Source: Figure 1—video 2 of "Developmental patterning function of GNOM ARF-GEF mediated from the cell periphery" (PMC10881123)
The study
The authors compare two related Arabidopsis thaliana ARF-GEFs (activators of ARF small GTPases, which act in membrane trafficking): GNOM (GN), needed for developmental patterning, and its closest homologue GNL1, which cannot replace it. They ask where in the cell each one acts.

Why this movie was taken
It is the GNL1 half of a side-by-side comparison; a matching movie shows GN-GFP. GNL1-GFP is expressed from the GN promoter, apparently in wild-type plants (stated for the confocal images of these lines), with no drug treatment. The tissue is epidermis of the early elongation zone, in excised root tips of 7-day-old seedlings. Imaging is TIRF, which shows fluorescence at the plasma membrane and in the cytoplasm just beneath it. Single panel, one channel; grey level is GFP signal. Time lapses were 100 frames at 1 s intervals, 200 ms exposure; the printed clock (min:s) starts at 00:01 and ends at about 01:40. The file has 150 frames, only about 100 distinct, so some are repeated or blended. Scale bar 10 µm.

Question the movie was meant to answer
Where does GNL1-GFP signal appear near the cell surface, and how does it behave over time?

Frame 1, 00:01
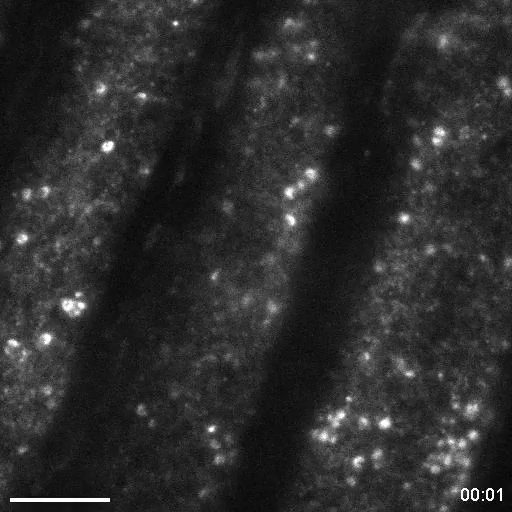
Three neighbouring files of root epidermal cells lie against the coverslip, and TIRF samples only their outer plasma membrane and a thin layer of cortical cytoplasm; the dark bands between files are probably where the cell surfaces curve out of reach. ARF-GEFs load GTP onto ARF GTPases at membranes, so that ARFs can recruit coats and form vesicles. From other work, GNL1 acts at the Golgi, supporting COPI-dependent traffic back to the ER. GN shares that role but also supports developmental patterning, which GNL1 cannot do. Because the GN promoter drives GNL1-GFP here, differences from GN-GFP should mainly reflect the proteins themselves, and the question is whether GNL1 also occupies sites on the cell surface.

At this moment, untreated cells hold GNL1-GFP mostly in bright bodies roughly 1 µm across, some single and some clustered, notably toward the lower part of the right-hand cell. A few look hollow or lobed. Their size fits Golgi stacks lying close beneath the membrane, though no Golgi marker confirms this. Between them, cells carry a dim, mottled signal, probably cytosolic GNL1 plus out-of-focus organelles; faint small dots within it could be small membrane structures or noise. One frame cannot separate mobile organelles from stable plasma membrane sites; persistence and movement will.

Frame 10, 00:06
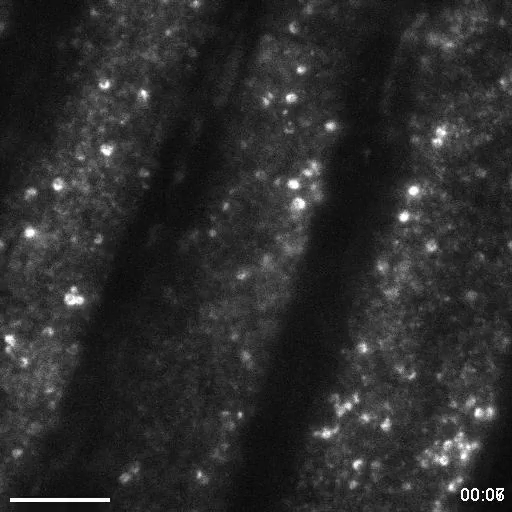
The large GNL1-GFP bodies now prove to be mobile organelles rather than fixed membrane sites, which strengthens the Golgi reading. They move independently: at the near edge of the right-hand cell, one travels nearly 3 µm in about 5 s, roughly 0.5 µm/s, towards a neighbour that hardly shifts, and a pair farther up also stays put. In the middle cell, bodies slide slightly in the opposite direction, so stage drift cannot explain the motion. In other plant cells, Golgi stacks show similar stop-and-go movement driven by myosin XI on actin; that is probably the motor here.

The travelling body brightens as it moves, and bright bodies appear near the top of the middle cell. Both probably reflect organelles rising into the thin illuminated layer, not new GNL1 recruitment. The clustered bodies in the left-hand and right-hand cells rearrange but stay grouped. The faint dots between them do not yet resolve as stable plasma membrane foci.

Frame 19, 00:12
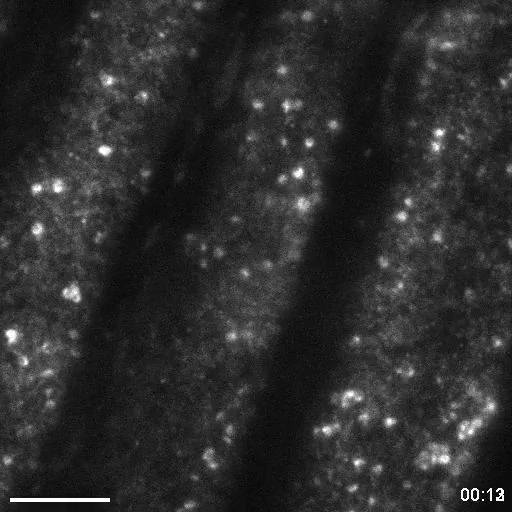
The Golgi-like bodies carrying GNL1-GFP keep moving by stop-and-go, each on its own course. In the right-hand cell, the body that travelled earlier slows and all but halts beside its nearly stationary neighbour. Toward the upper end of the middle cell, one body moves about 2–3 µm down the file and meets another, while a second, only a few micrometres away, creeps up the file at about 0.4 µm/s. Opposite motion so close together in one cell argues against bulk cytoplasmic flow and fits transport along separate actin tracks, probably by myosin.

Grouping is also reversible: the large cluster along the far edge of the right-hand cell divides, with some bodies moving up that edge and others staying together, while the near-edge clusters only rearrange. The left-hand cell's three-lobed group also holds together, so lack of movement alone does not indicate a plasma membrane site. The dim mottle between bodies keeps changing, and no small foci clearly persist at the cell surface.

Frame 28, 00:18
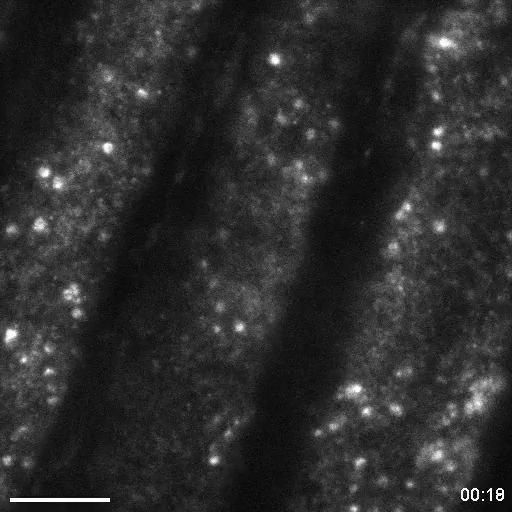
GNL1-GFP stays on Golgi-like bodies that travel at quite different speeds in the same cell. In the right-hand cell, one moves about 2.5 µm up the file within 2–3 s, roughly 1 µm/s, before it is lost from view. Another near that cell's near edge covers about 1.5 µm, then slows, while the close pair above holds its place. This fits intermittent motor attachment, probably to actin. In the left-hand cell, one member of a pair shifts nearly 2 µm while its partner barely moves.

Brightness also changes with little or no travel. A body on the right-hand cell's near edge fades in place, while one near the top of the middle cell brightens as it shifts about 1 µm. Neighbours changing oppositely argue against a general focus change. Organelles moving in depth are the simplest explanation, but GNL1 exchange with the cytosol could contribute. Between them, cells still show only changing mottle, with no convincing stable plasma membrane foci.

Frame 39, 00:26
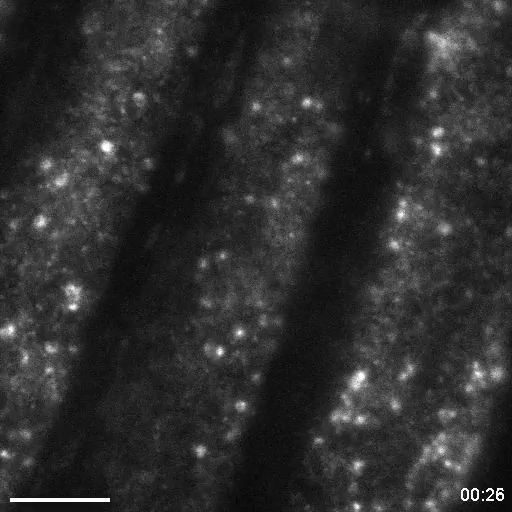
Neighbouring Golgi-like bodies carrying GNL1-GFP are sorted onto opposing courses. Toward the lower end of the middle cell, two bodies less than 2 µm apart separate to about 6 µm: one moves down the file at roughly 0.4–0.5 µm/s, the other more slowly up it. Higher in the same cell, one body drifts about 2.4 µm down and slows, while its neighbour shifts only about 0.5 µm. This again favours individual motor transport, probably along actin, over bulk flow. The right-hand cell's close pair and the left-hand cell's lobed cluster stay together.

Around 00:20, many bodies briefly look ring-shaped in all three cells, then all blur together until about 00:24 and partly recover. GNL1 may lie around Golgi rims, but such synchrony means the focus moved, so neither change is evidence of remodelling. The right-hand cell's far-edge group edges up the file, but its separate bodies stand out mainly in the sharp moments, so true loosening is uncertain. No persistent small plasma membrane foci stand out.

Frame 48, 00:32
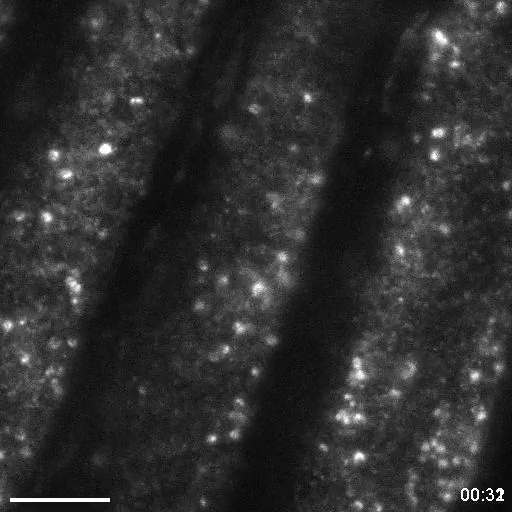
Golgi-like bodies carrying GNL1-GFP can reverse direction. The middle-cell body that had been heading down the file now creeps about 1.6 µm back up it, at roughly 0.3 µm/s, while the partner it left behind stalls and dims. In other plant cells, Golgi can switch between actin filaments or bundles of differing polarity; that, or a tug from neighbouring membranes, could explain the turn.

Farther up the same cell, a faint body brightens sharply around 00:28–00:29, then travels about 2.5 µm up the file at some 0.6–0.7 µm/s. It probably rose toward the membrane as it moved, though added GNL1 recruitment is not excluded.

In the right-hand cell, hazy patches at the top and at the lower far edge resolve into separate bodies at about the same time, so a focus shift probably contributes, and this need not be cluster break-up. The close pair and the left-hand lobed cluster persist with only small shifts. Stable small plasma membrane foci still do not appear.

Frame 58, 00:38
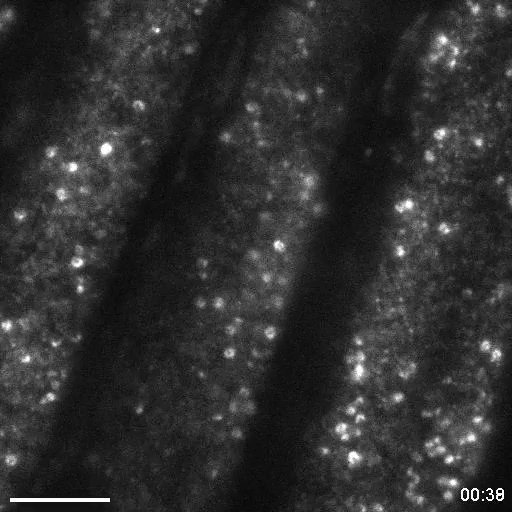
GNL1 probably concentrates around the margins of the Golgi-like bodies. Clear rings, roughly 1 µm across, appear in all three cells when the whole view sharpens at about 00:33, and they remain for several seconds while some of the bodies travel. Good focus reveals the rings, but their persistence on moving bodies suggests a real hollow arrangement; solid-looking bodies beside them may lie at another depth or angle. In other cells COPI machinery lies at cisternal rims, which would fit.

In the left-hand cell, the lobed cluster that had barely shifted moves 1–2.5 µm up the file and stretches into a short column of separate bodies, a ring among them, so its members were grouped but not fused or anchored. Another body there climbs about 2.7 µm at some 0.45 µm/s, while the brightest body stays put.

In the middle cell, one body slides about 2 µm down the file and comes to rest near a stationary neighbour. A bright patch alongside resolves into two bodies; overlapping organelles parting is likelier than division. No stable plasma membrane foci emerge.

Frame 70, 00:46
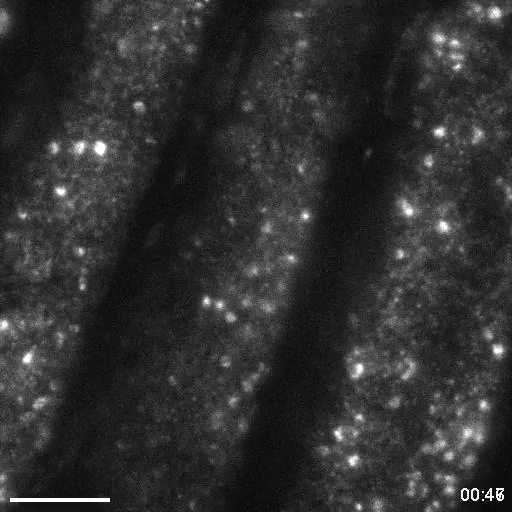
Golgi-like bodies carrying GNL1-GFP switch abruptly from pausing to travelling. In the left-hand cell, one sits still until about 00:42, then climbs about 2 µm, reaching roughly 0.45 µm/s, and draws level beside the nearly stationary brightest body. In the middle cell, a ring-shaped body holds until about 00:44, then moves up the file at some 0.5–0.6 µm/s, dimming as it goes. Such late, separate starts suggest local motor engagement or release from a tether. A faint spot between the middle and right-hand files stays fixed, so the tissue is not drifting.

Grouping also changes: in the middle cell, two close bodies separate, one settling beside a slow pair to make a trio while the other moves further off. The right-hand cell's close pair turns but stays together.

Fewer rings are clear by the end, so their visibility still depends partly on depth or orientation. Within the cells, no stable small plasma membrane foci stand out.

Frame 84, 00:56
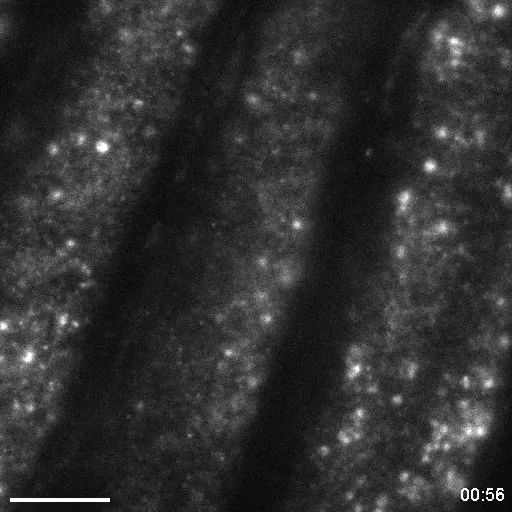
Golgi-like bodies carrying GNL1-GFP leave the cortex one by one. The middle cell's trio, still complete at about 00:48, disappears member by member over the next 8 s or so. One member fades by about 00:49. A second creeps 1.5–2 µm up the file, dimming as it goes, and is lost by about 00:53. The last stays bright until then, slides over 1 µm down the file and fades by about 00:56. Other bodies nearby persist, so bleaching or a general focus change is unlikely to explain the losses. The organelles probably sank beyond the thin illuminated layer, though GNL1 release from their membranes cannot be excluded.

On the right-hand cell's far edge, one body climbs about 3.5 µm, initially at some 0.5 µm/s, while its partner moves only about 1 µm and dims. Just below, another rises about 2 µm and pauses, while the rest of the group stays crowded. The left-hand cell's brightest body has stayed within about 0.6 µm of one place since the movie began. Its size suggests a paused or tethered organelle rather than a plasma membrane focus, and no small stable foci appear in the changing mottle.

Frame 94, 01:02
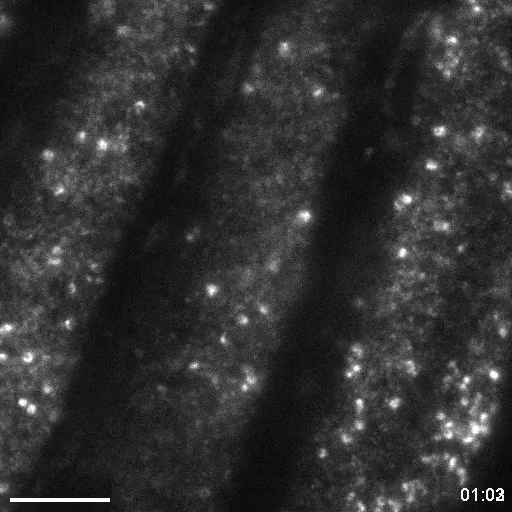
Golgi-like bodies carrying GNL1-GFP can also travel across the cell, not only along the file. In the middle cell, two bodies about 1.3 µm apart at 00:57 separate to nearly 4 µm. One holds until about 00:59, then travels some 3 µm at roughly 1 µm/s, while its partner moves more slowly, about 2 µm. A third crosses about 2 µm away from the near edge and slows. Such different starts and speeds again fit separate attachments to cortical tracks, probably actin.

Between about 00:59 and 01:01, bodies in all three cells sharpen together and many look ring-shaped, so a focus change probably contributes. A diffuse patch in the middle cell becomes a bright body at the same spot then, more likely an organelle entering clear view than new GNL1 recruitment.

The right-hand cell's close pair turns without parting, and the left-hand cell's brightest body remains parked. Even in this sharper view, no stable small plasma membrane foci stand out.

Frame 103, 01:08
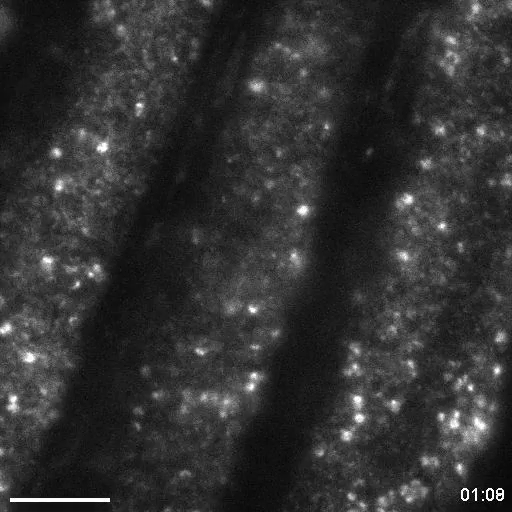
The middle cell replaces much of its visible set of Golgi-like GNL1-GFP bodies within about 6 s. Three neighbours in its lower half disappear by about 01:04, and a brighter one beside them creeps about 1.3 µm up the file, dimming steadily until it is lost. Others then appear, including a row across the lower part of the cell that builds up from about 01:05 to 01:08. Meanwhile, the edge group just beside that row, the bright body higher on the same edge and most bodies in the right-hand cell persist, so the change is local rather than general bleaching or defocus. The organelles probably moved into and out of the illuminated cortex; several vanishing together hints that a patch of cytoplasm shifted in depth, though GNL1 exchange remains possible.

In the left-hand cell, a close pair turns and shifts about 1–1.5 µm without parting, while the parked body above it stays put. Faint small dots become clearer in the middle cell by 01:08, but one moment cannot show whether they are stable plasma membrane foci.

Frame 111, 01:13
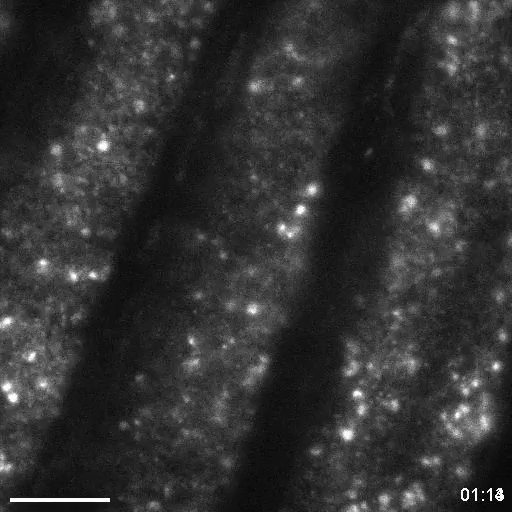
Golgi-like bodies carrying GNL1-GFP gather along one stretch of cortex in the middle cell. On its near edge, a bright body leaves a hazy patch, climbs about 2 µm by about 01:10 at up to 0.9 µm/s, then brakes below a neighbour that stays put throughout. It then resolves into two bodies about 1 µm apart, more likely overlapping organelles parting than division. Another brightens just above from about 01:11, making a loose chain of four. Approach followed by abrupt slowing suggests motor transport ending in detachment or tethering, though the tether is a guess.

Lower down, what appears to be one body crosses about 6 µm of cell in some 5 s, reaching about 1.6 µm/s in mid-course, then dims as it slows. The recently assembled row there disperses by 01:11, so its stay was brief.

The left-hand cell's brightest body remains parked. The faint dots seen at 01:08 are not recognisable now, but slight blurring of bodies by 01:13 means their loss cannot be timed; they offer no support for stable plasma membrane foci.

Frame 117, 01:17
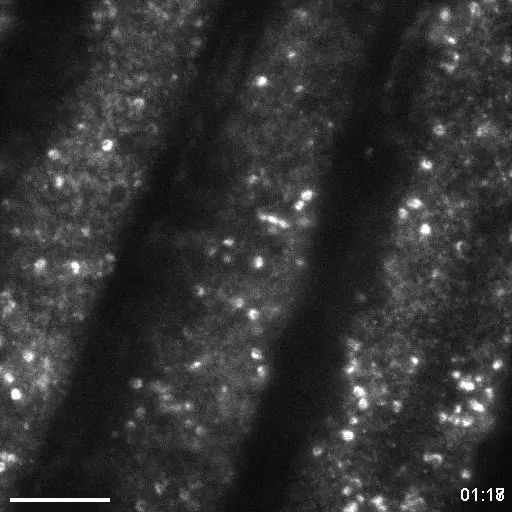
The middle cell pulls its short chain of Golgi-like GNL1-GFP bodies apart. The inner two, about 1 µm apart at 01:13, draw out by 01:15–01:16 into a beaded bar that reaches about 3 µm. Its front end moves across the cell, away from the edge, at about 0.6 µm/s, while its rear shifts under 1 µm. That is longer than a single body, so several organelles lined up along one track, or a membrane stretched by uneven pull, would both fit. The chain's other two members instead close from over 2 µm to about 1.3 µm, so any tethering there is loose.

Further down the same cell, a faint body brightens in place from about 01:15, before sharpening in all three cells at 01:17 points to a focus change. The right-hand cell's far-edge cluster then resolves into many bodies, so this is not dispersal. The left-hand cell's brightest body looks ring-shaped and has shifted only about 0.5 µm. Even in the sharper view, persistent small plasma membrane foci are not evident.

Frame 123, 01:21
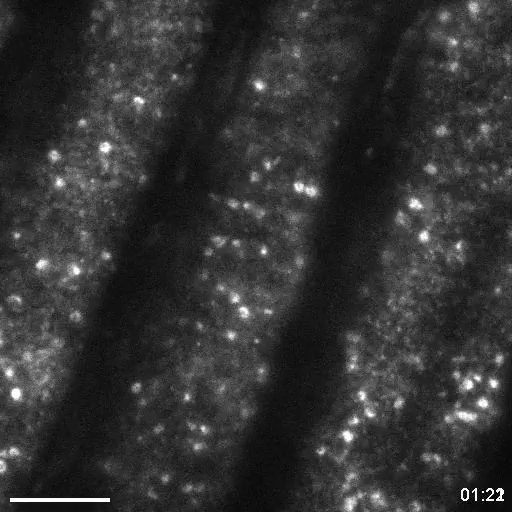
The middle cell draws its beaded bar out into a row of separate Golgi-like GNL1-GFP bodies. Its front advances about 5 µm across the cell, away from the edge, at roughly 1.2 µm/s, about twice as fast as its rear, and by 01:21 at least three dimmer bodies are spread along some 5 µm. Following one course at different speeds favours several organelles on a shared track, probably actin, over the single stretched membrane considered earlier, though connections too faint to see remain possible.

The two bodies left at the edge turn through a large angle yet stay about 1.3 µm apart, so they may be more firmly linked than the loose chain suggested. Lower on that edge, one body leaves its dimming, stationary partner and travels over 3 µm inward and up the file at about 0.8 µm/s.

The left-hand cell's ring-shaped body stays parked. One small spot in the middle cell lasts about 3 s almost in place, too briefly to call a stable plasma membrane focus.

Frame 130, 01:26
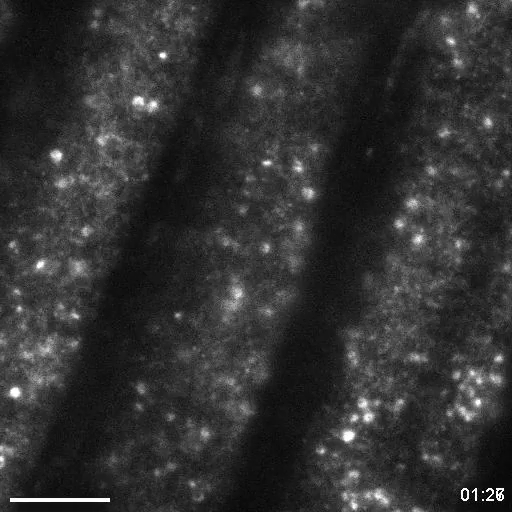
The middle cell now parts the two Golgi-like GNL1-GFP bodies at its near edge: one climbs about 2 µm at roughly 0.4 µm/s, slowing near the end, while its partner stays put. Their spacing grows from about 1.2 to 2.8 µm, so the firm link suggested earlier now looks unlikely.

The same cell's row of bodies is still recognisable around 01:23 but lost by about 01:25. Farther down, two sharp bodies merge into a hazy patch, while a body between the two groups persists. The loss is therefore local, probably organelles sinking from the illuminated cortex, although GNL1 release remains possible.

In the left-hand cell, the bright body that had been parked since the start dims abruptly at about 01:24–01:25, to less than half its contrast, leaving only a faint remnant within about 1 µm of its site. Neighbours stay bright, so this too is local, and even the longest pause ends. Higher up, another body brightens and edges to about 1.5 µm from a stationary neighbour.

One compact spot in the middle cell persists nearly in place for 5 s, but it began as a larger, tailed body, so it is more likely an organelle than a plasma membrane focus.

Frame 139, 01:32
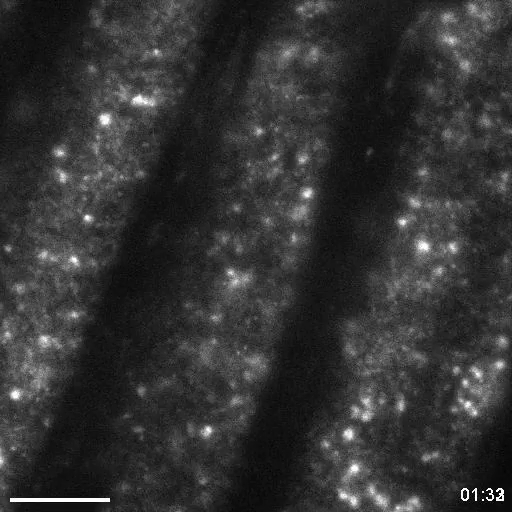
The left-hand cell probably brings its long-parked Golgi-like GNL1-GFP body back into the illuminated cortex and then sends it off. A faint body less than 1 µm from the old site brightens strongly by about 01:28 with little travel, then climbs about 2 µm, most of it after 01:30 at roughly 0.6 µm/s. It probably rose toward the membrane before a motor pulled it along, though added GNL1 recruitment could also brighten it. A faint signal bridges the gap, so the same organelle is likely but not certain. If so, its long pause was reversible. The close pair above draws together into a short bar without leaving.

In the middle cell, the hazy patch resolves into a compact body and then, by 01:32, a small cluster. This favours depth change or overlap over GNL1 release, although the bodies' identities cannot be followed through the haze. At the near edge, one body stays put while another climbs about 1.5 µm toward it.

The compact spot watched earlier holds until about 01:30, then dims or shifts about 0.7 µm, so it too fails as a stable plasma membrane focus.

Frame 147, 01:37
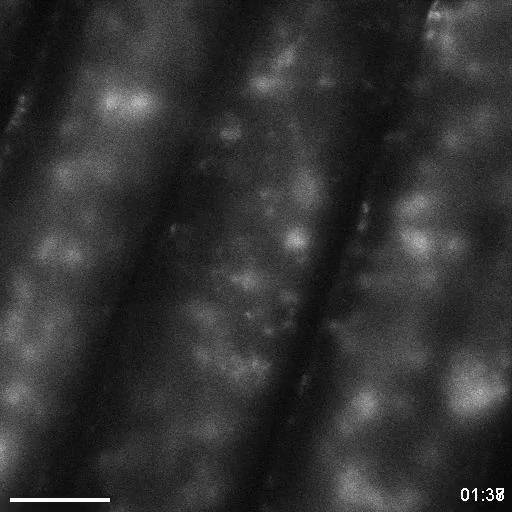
The left-hand cell delivers a Golgi-like GNL1-GFP body to a group and stops it there. The body that had been climbing rises another 1.5 µm or so, mostly by about 01:34 at roughly 0.6 µm/s, then brakes about 3 µm from the nearly stationary bar. This again fits motor transport ending in detachment or loose tethering. In the right-hand cell, the far-edge cluster holds a ring of bodies some 3–4 µm across. Golgi may be crowding around an unlabelled organelle or vacuolar lobe, though that is a guess.

At the end, bodies in all three cells blur together within about a second and the cytoplasmic mottle is lost. The focal plane has moved, so this is not GNL1 release. Bright groups remain as haze where they were. Small spots sharpen along the grooves between files, probably at cell flanks farther from the coverslip; a single view cannot tell GNL1 there from wall autofluorescence. Up to the blur, no stable plasma membrane foci stand out.

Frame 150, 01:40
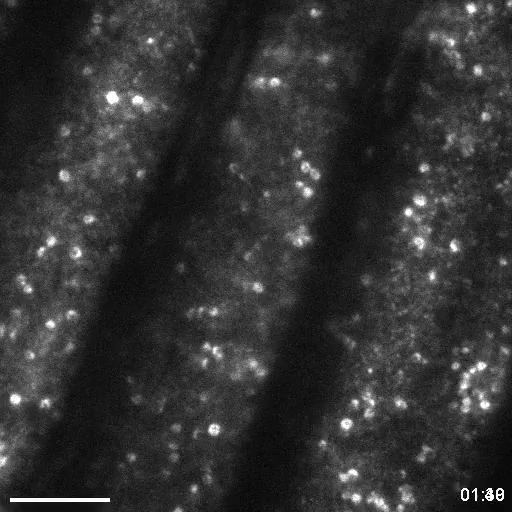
GNL1 is still on its Golgi-like bodies: once the cortex returns to focus, sharp bodies reappear in all three cells. The blur deepened through about 01:38–01:39 and reversed within a second or so, which confirms that it was optical rather than loss of GNL1 from membranes. Groups reappear where haze had marked them: the left-hand cell's bright pair, the middle cell's near-edge groups, and the right-hand cell's far-edge cluster. That cluster is again an arc of bodies some 4 µm across, so the crowding is real, though what it surrounds is unknown. Rings about 1 µm across sit beside solid-looking bodies, which still fits GNL1 at Golgi margins.

The spots along the grooves vanish as the cortex sharpens, so they lie at another depth. Small dots show in the mottle, but one sharp view, possibly blended, cannot test their persistence. Across the movie, GNL1 at the cell surface appears mainly on mobile, Golgi-like organelles, with no convincing stable plasma membrane foci.

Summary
GNL1 helps return COPI traffic from Golgi to ER, presumably by activating ARF; that role comes from other work [PMC6264874]. Here GNL1-GFP concentrates on bodies about 1 µm across, probably Golgi stacks close under the plasma membrane. By 00:06 they prove mobile, and each then stops and starts on its own, usually at 0.3–1.2 µm/s, near average Golgi speeds of about 0.7–1 µm/s in tobacco leaf cells [PMC8514473]. Neighbours part in opposite directions (00:26), one reverses (00:32), and several spread along one line across the middle cell (01:17–01:21). This fits individual motor transport, probably myosin on actin, rather than bulk flow.

Groups form, loosen and disperse. Bodies also appear and vanish locally, as in the middle cell at 01:02–01:08, probably by moving in depth, although GNL1 exchange remains possible. Others stay at one spot for many seconds. Rings suggest GNL1 lies around Golgi margins. The whole view sharpens or blurs at times (00:20–00:25, 00:33, 01:00, 01:17, 01:37–01:40); these changes are optical. Overall GNL1 distribution shows no clear trend.

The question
Near the cell surface, GNL1-GFP appears mainly on mobile Golgi-like bodies, over dim, changing mottle that is probably partly cytosolic. Frames 00:01, 01:02 and 01:40 show this distribution; 00:01–00:12, 00:26 and 01:17–01:21 show the movement. Small, stable plasma membrane foci are rare or absent: fewer than one small dot per 100 µm² of cell stays in place for 20 s. The matching GN-GFP movie has about 4–6 by the same count, so this kind of imaging can reveal such foci, and the two proteins differ. The longest-lasting GNL1 spots are large and sometimes ring-shaped, so they look like paused organelles. However, this compares one movie of each, no marker confirms Golgi, and focus changes and 1 s sampling could hide weak or brief GNL1 foci, such as the small dots at 01:08 and 01:40.

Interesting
1. Rings about 1 µm across travel beside solid bodies (00:38, 01:40). GNL1 may occupy cisternal rims, where COPI acts. Moderate confidence, because rings are clearest just after the focus sharpens. Test: super-resolution imaging with Golgi and COPI markers.

2. Some sites hold bodies for a long time. One in the left-hand cell is occupied from 00:01 until its body dims at 01:24–01:25; a body then brightens beside it by about 01:28 and climbs away, leaving the site empty at 01:40. The right-hand cell has a similar site until at least 01:21. Golgi may be tethered there reversibly, perhaps to ER near the plasma membrane. Occupancy is fairly certain; the same body throughout is likely, the tether a guess. Test: faster tracking with ER and contact-site markers, and optical tweezers.

3. The right-hand cell's far-edge cluster forms a ring or arc 3–4 µm across (01:37–01:40). Golgi may crowd around an organelle or vacuolar lobe. The arrangement is clear, its cause speculative. Test: co-image tonoplast, plastid and actin markers, then depolymerise actin.

